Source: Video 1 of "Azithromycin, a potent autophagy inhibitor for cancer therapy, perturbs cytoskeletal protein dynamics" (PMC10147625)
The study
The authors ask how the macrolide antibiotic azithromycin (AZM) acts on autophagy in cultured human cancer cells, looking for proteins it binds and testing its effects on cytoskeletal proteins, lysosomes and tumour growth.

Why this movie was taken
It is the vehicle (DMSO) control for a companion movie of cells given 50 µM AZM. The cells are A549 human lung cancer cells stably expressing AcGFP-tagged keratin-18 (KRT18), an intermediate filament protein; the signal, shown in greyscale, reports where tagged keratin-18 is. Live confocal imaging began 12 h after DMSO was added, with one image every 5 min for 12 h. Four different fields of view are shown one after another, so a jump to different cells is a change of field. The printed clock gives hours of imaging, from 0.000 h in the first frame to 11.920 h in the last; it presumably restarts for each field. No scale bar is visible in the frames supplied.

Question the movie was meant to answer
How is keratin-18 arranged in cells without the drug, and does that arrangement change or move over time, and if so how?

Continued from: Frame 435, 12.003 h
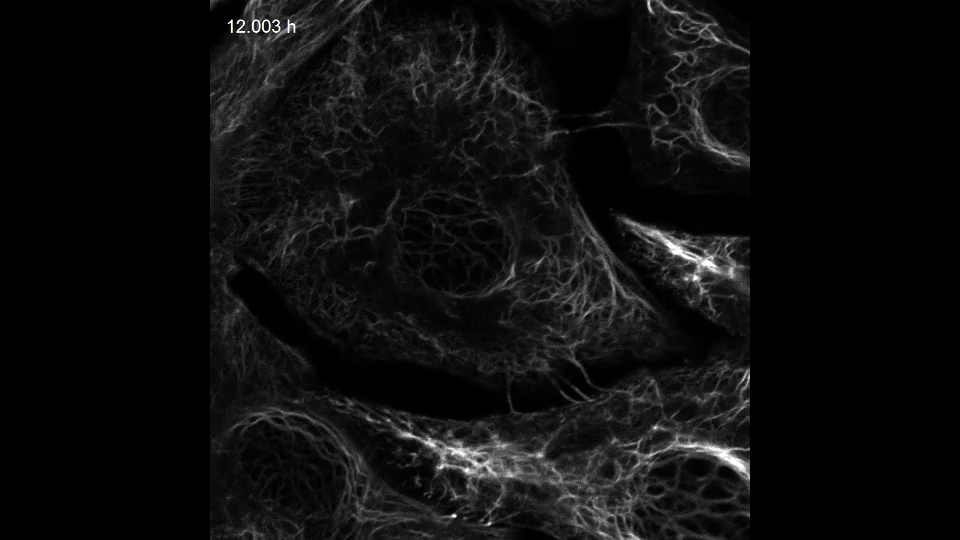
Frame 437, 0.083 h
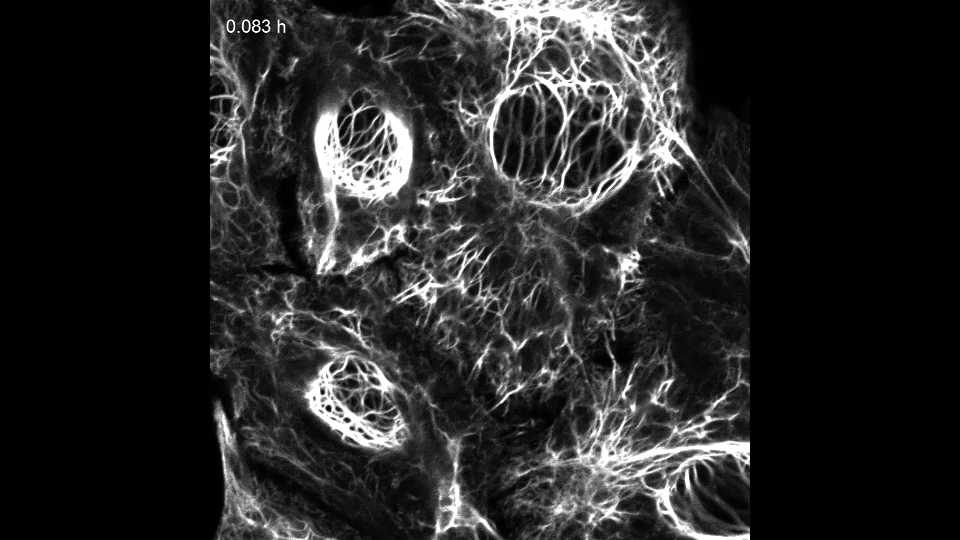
This is a fourth field of control cells with the clock restarted, and these closely packed A549 cells concentrate keratin-18 around their nuclei in several cage designs. The upper-left cell has the most polarised one, a dense cup around much of the probable nucleus that is open at one end, with a thick bundle running from its side to a cell corner. The cup may mechanically couple nucleus and margin, but its signal is saturated, so its density cannot be judged. The upper-right cell spans a larger nucleus with long, roughly parallel strands inside a strong ring that joins a thick marginal mesh, while the lower-left cell has a polygonal basket.

Within five minutes the cages largely keep their strand patterns, although a small loop becomes clearer at the cup's open end, through remodelling or focus shift. Short, branched bundles between the upper cells rearrange more, so the stable core with a faster periphery recurs over this brief interval.

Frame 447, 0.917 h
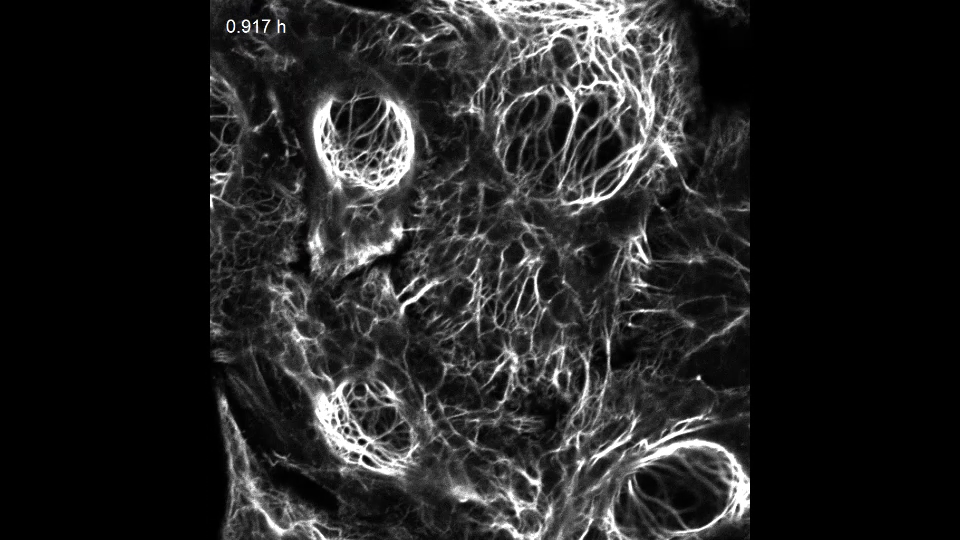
The control cells are linking short, branched keratin-18 bundles into a continuous mesh and loosening the denser parts of their nuclear cages. Between the nuclei, fragments that looked separate become a polygonal network by 0.75 to 0.917 h, and fine branched filaments fill the dark zone beside the lower-left cage from about 0.5 h. End-joining and subunit exchange probably contribute, although cell spreading or overlap could bring existing filaments into view.

The upper-left cell's thick bundle to its corner thins from about 0.5 h and is gone by 0.917 h, while its cup persists and its wall resolves into separate strands. The cup therefore does not depend on that bundle for its shape over this interval. The upper-right cage keeps its ring until about 0.5 h, then part of the rim thins and merges with the surrounding mesh, so even the core can begin remodelling within an hour, unless focus shifted.

The lower-right cage moves inward as its fan of bundles shortens and realigns alongside it, consistent with filaments being carried with the nucleus.

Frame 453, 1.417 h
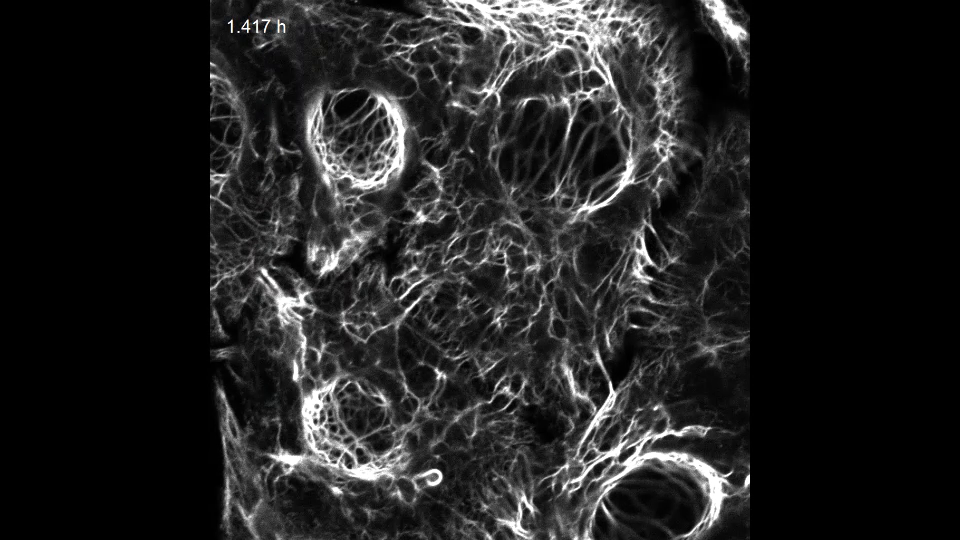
The lower-left cell is gathering loose keratin-18 mesh into marginal bundles anchored at two corners, while its nuclear cage relaxes from a tilted oval into a rounder, more even basket by about 1.25 h. A bundle under the cage ends in a dense corner node from 1.167 h. Along the adjoining flank, mesh straightens into a cable reaching a second node by 1.333 h. Actomyosin tension between adhesions or cell contacts probably aligns the filaments, though neither is labelled.

On the opposite side, a diffuse patch gives way to a short, wavy bundle that bends into a hook by 1.167 h and nearly a ring by 1.417 h, consistent with a released bundle buckling.

The upper-left cup keeps its open-ended design: its thick walls become finer and more separate but still do not meet, and only a thin arc of keratin spans the end between them. The upper-right cage keeps its spanning strands as its rim thins further, suggesting separately remodelled parts. The lower-right cage continues its inward drift, slowing to a stop by about 1.33 h, while strands beside it splay into a branched mesh.

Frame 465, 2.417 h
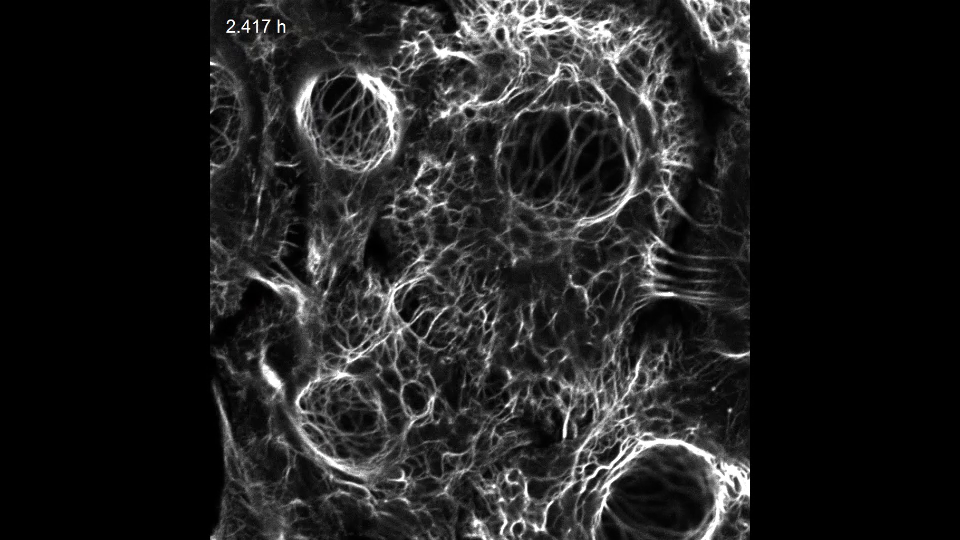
The lower-left cell fuses its marginal bundles into one cable, then thins it within the hour. By 1.75 h the corner node and the bundle under the cage form a single thick, straight cable, while the flank cable I described fades. The cable bows against the nucleus from 1.917 h, then thins and leaves a detached clump at its outer end by 2.417 h, consistent with lost anchorage followed by unbundling. The hook proves to be the cable's curled inner end and disappears as the cable thins. Meanwhile the cage's heavy wall becomes fine mesh, and strands above it converge on a new node from about 2.083 h.

The upper-right cell and its right-hand neighbour draw comb-like strands into straight, parallel bundles as a gap opens below them from 1.917 h, probably at tensioned desmosomal contacts. The upper-right cage regains a nearly complete rim by 2.417 h, so its earlier thinning was reversible or a focus effect.

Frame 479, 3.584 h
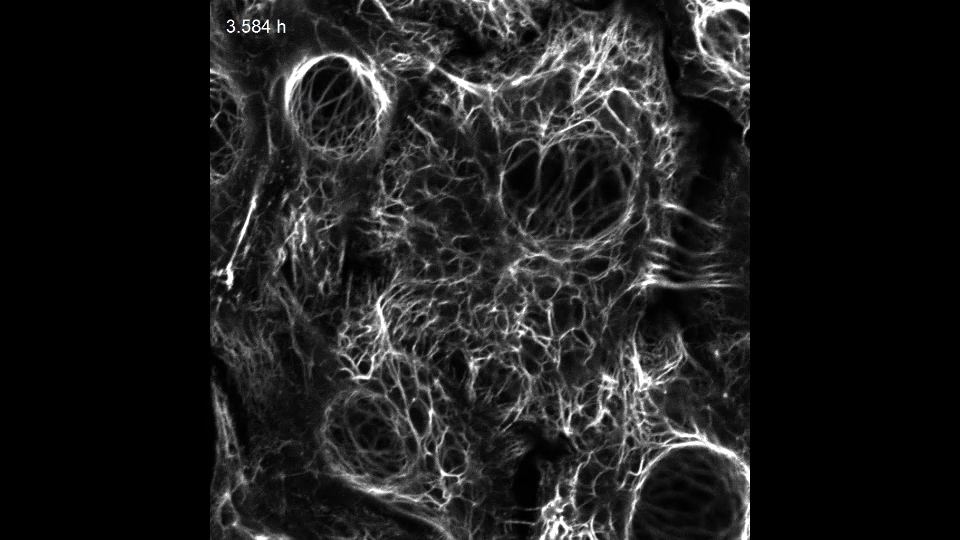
The control cells keep forming tension-aligned keratin-18 bundles at shifting margins while their nuclear cages travel and change more slowly. Along the left neighbour's flank, short pieces become one straight cable by about 2.8 to 3.2 h, look broken at 3.417 h, then straighten again by 3.584 h, ending in a dense clump. Lateral joining under fluctuating tension probably explains this, though focus could mimic the break. The upper-right cell draws its marginal mesh into a thick, concave band as a gap opens above it around 3.0 h; the band then splays into a fan. In contrast, its parallel bundles toward the right-hand neighbour persist, suggesting durable, loaded contacts.

The upper-left cage keeps its spanning strands, but its two thick walls join as a dense arc over the end that had been thinner. The lower-left cell's detached clump is gone by about 3.2 h, supporting disassembly or dispersal. Its cage moves inward as strands from the persistent node realign along its inner flank, perhaps pulling it.

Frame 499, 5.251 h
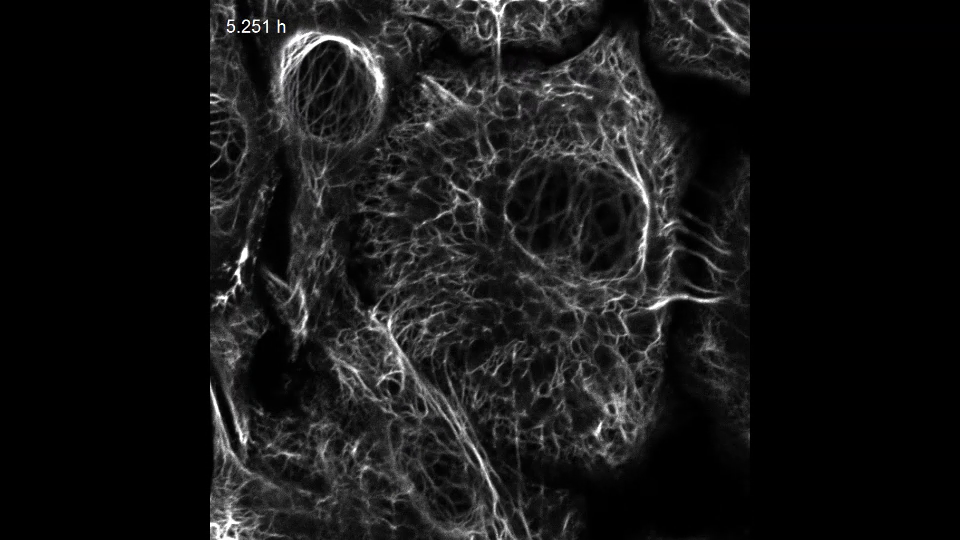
The large upper-right cell loses one contact while keeping another, and its keratin-18 reorganises differently at each. Toward the lower-right cell, tangled bundles are drawn into comb-like strands as a gap opens by 4.168 h; only a thin thread remains at 4.418 h and none at 4.668 h. The freed lobe's bundles gather into a clump around 5.0 h, then loosen into mesh, consistent with lost tension followed by unbundling. Its strands to the right-hand neighbour survive but bow by 5.251 h as the lowest thickens, so these contacts are durable but, contrary to my earlier note, not steadily loaded.

The lower-left cell aligns strands from its persistent node into a long cable, mostly after 4.168 h. Its cage elongates and moves away from the node, beside the cable, which weakens my idea that those strands pull it inward. The upper-left cage keeps its dense arc and spanning strands, whereas the left neighbour's cable breaks into clumps by 5.0 h, probably after losing tension.

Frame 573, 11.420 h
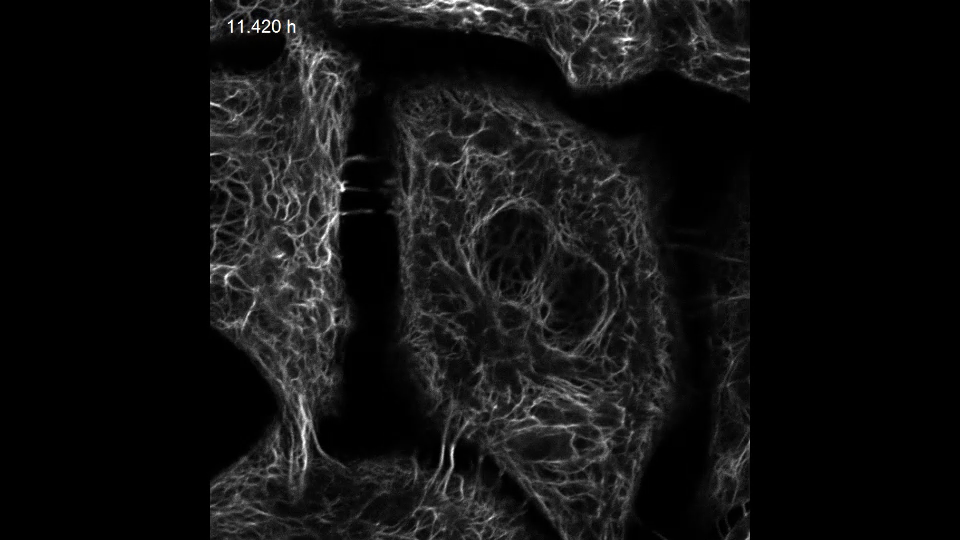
The control cells keep exchanging contacts, and their keratin-18 cables form and dissolve with them. Below the upper-left cage, loose bundles gather into a thick, straight cable toward the large cell by 7.335 h; by 8.335 h its inner end has buckled while the outer end stays straight, consistent with partial loss of tension. That caged cell has left the view by 9.086 h. A left-hand cell then spreads into the space and is linked to the large cell by strands by 9.919 h; as they part again after 10.4 h only a few straight threads remain.

The large cell's links to its right-hand neighbour straighten again by 7.335 h, then fade, so loading there is reversible. Along its lower contact, comb-like strands dwindle to a few bundles.

Its cage first thickens on the outer side at 6.252 h and then thins as a notch deepens: the outline is indented by 6.92 h and forms two adjoining rings by about 7.3 h, which persist to 11.420 h. Filaments probably follow a nuclear cleft, or two touching nuclei; the lasting pair argues against a brief focus change, but no DNA marker can decide. Bleaching probably contributes to the overall dimming.

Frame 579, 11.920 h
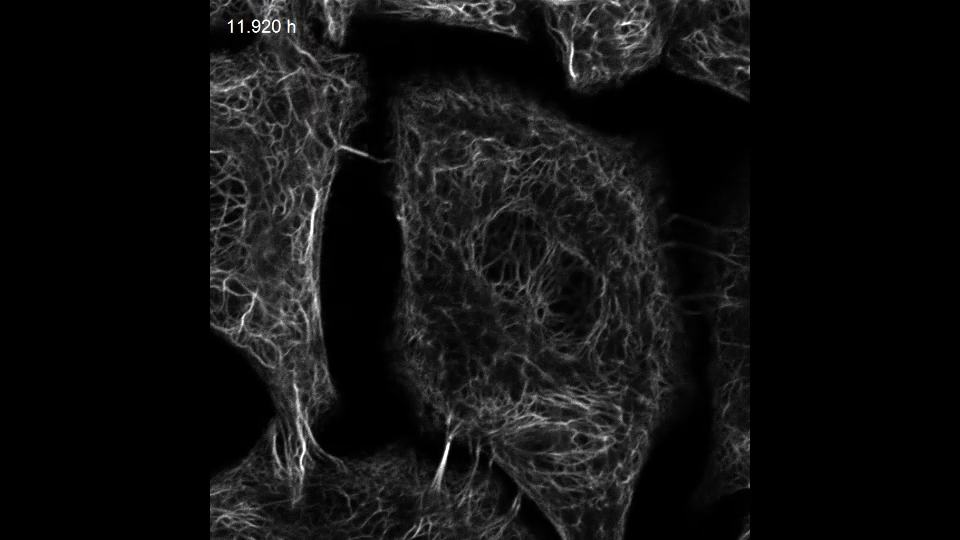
The left-hand cell loses two of its three thread-like links to the large cell, then rebuilds its keratin-18 along the freed margin. The lower thread is gone by 11.503 h, when the middle one ends freely in the gap, and that remnant has retracted by 11.587 h. Stubs remain on the large cell, with a bright clump on the left cell that fades by about 11.753 h, consistent with rupture and recoil. The left cell's margin then bows inward between its remaining anchorages, while a kinked bundle rooted at the lost lower thread straightens into a marginal cable. Actomyosin line tension probably drives this. The surviving thread thickens and straightens on the left cell's side by 11.920 h but stays thin and bent near the large cell, so it may take up some load without being fully taut.

Below the large cell, two bent bundles merge into one straight cable by about 11.670 h. Its paired cage rims loosen into finer mesh within half an hour, through remodelling or a focus shift. Faint threads still reach the right-hand neighbour, so those links had not disappeared entirely.

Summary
Keratin-18 forms a continuously remodelled network that links the nuclear region to cell margins and contacts in these A549 cells. Dense nuclear cages usually keep their strand pattern for minutes to about an hour, while the peripheral mesh rearranges within 5–15 min. In field 1, a cable between separating cells persists to 2.25 h and is gone by 2.583 h, and a dimmer cell migrates with its cage, mainly at 5.67–6.75 h. In field 2, straight strands over one nucleus become a polygonal basket (1.083–3.167 h), and the cell later migrates toward its neighbour, withdrawing its tail at 11.17–11.34 h. In field 3, mesh is drawn into aligned cables by 4.168 h, a straight link is lost between 7.335 and 7.419 h, one cell's cable is mesh again by 8.252 h, and new bundles form by 11.753 h. In field 4, cables form, buckle and dissolve throughout, and two threads are lost at 11.42–11.587 h. Tension at moving margins and contacts probably aligns the filaments, and its loss probably lets bundles loosen. Bleaching and focus drift limit what brightness and fine changes can show.

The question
The movie answers this clearly for the overall pattern and partly for how it changes. Without the drug, most cells hold an extended filament network: a ring or basket around the probable nucleus, a peripheral mesh, and bundles toward margins and contacts (0.000 h in fields 1 and 3; 0.083 h in fields 2 and 4). The network is dynamic but stays filamentous. Cages move and change design (field 2, 0.083–6.252 h), and mesh and cables interconvert (field 3, 4.168–12.003 h; field 4, 1.417–2.417 h). The punctate cell in field 1 is an exception. Single planes at 5-min intervals cannot separate transport from subunit exchange or measure tension, and this movie alone cannot show azithromycin's effect.

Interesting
1. One untreated cell in field 1 holds keratin as dots that grow and round up as its last threads disappear (0.000–0.33 h), then give way to diffuse signal between 1.25 and 1.42 h. This could be mitotic or stress-related disassembly, or granules of tagged protein: mutant keratin granules in MCF-7 cells also grow slowly and dissolve fast (PMC7840912). Confidence is low, since the cell fades without visible reassembly and probably shifts in focus. A DNA marker, z-stacks and phospho-keratin-18 staining would test it.

2. Intercellular cables straighten, bow and disappear, one straight link in field 3 within 5 min. In field 4 the surviving thread thickens and partly straightens after two others are lost. Contacts may share load through keratin; confidence is moderate for changing tension, low for load transfer. Laser cutting, myosin inhibition and labelled desmoplakin would test it.

3. Cages switch design within one cell, and field 4's large cell has a cage of two adjoining rings from about 7.3 h to at least 11.42 h. Cage form may follow nuclear shape and force; confidence is moderate for switching and for a lasting cleft or paired nuclei, low for cause. Lamin and DNA labels in z-stacks, with photoconvertible keratin to track filament exchange, would test it.

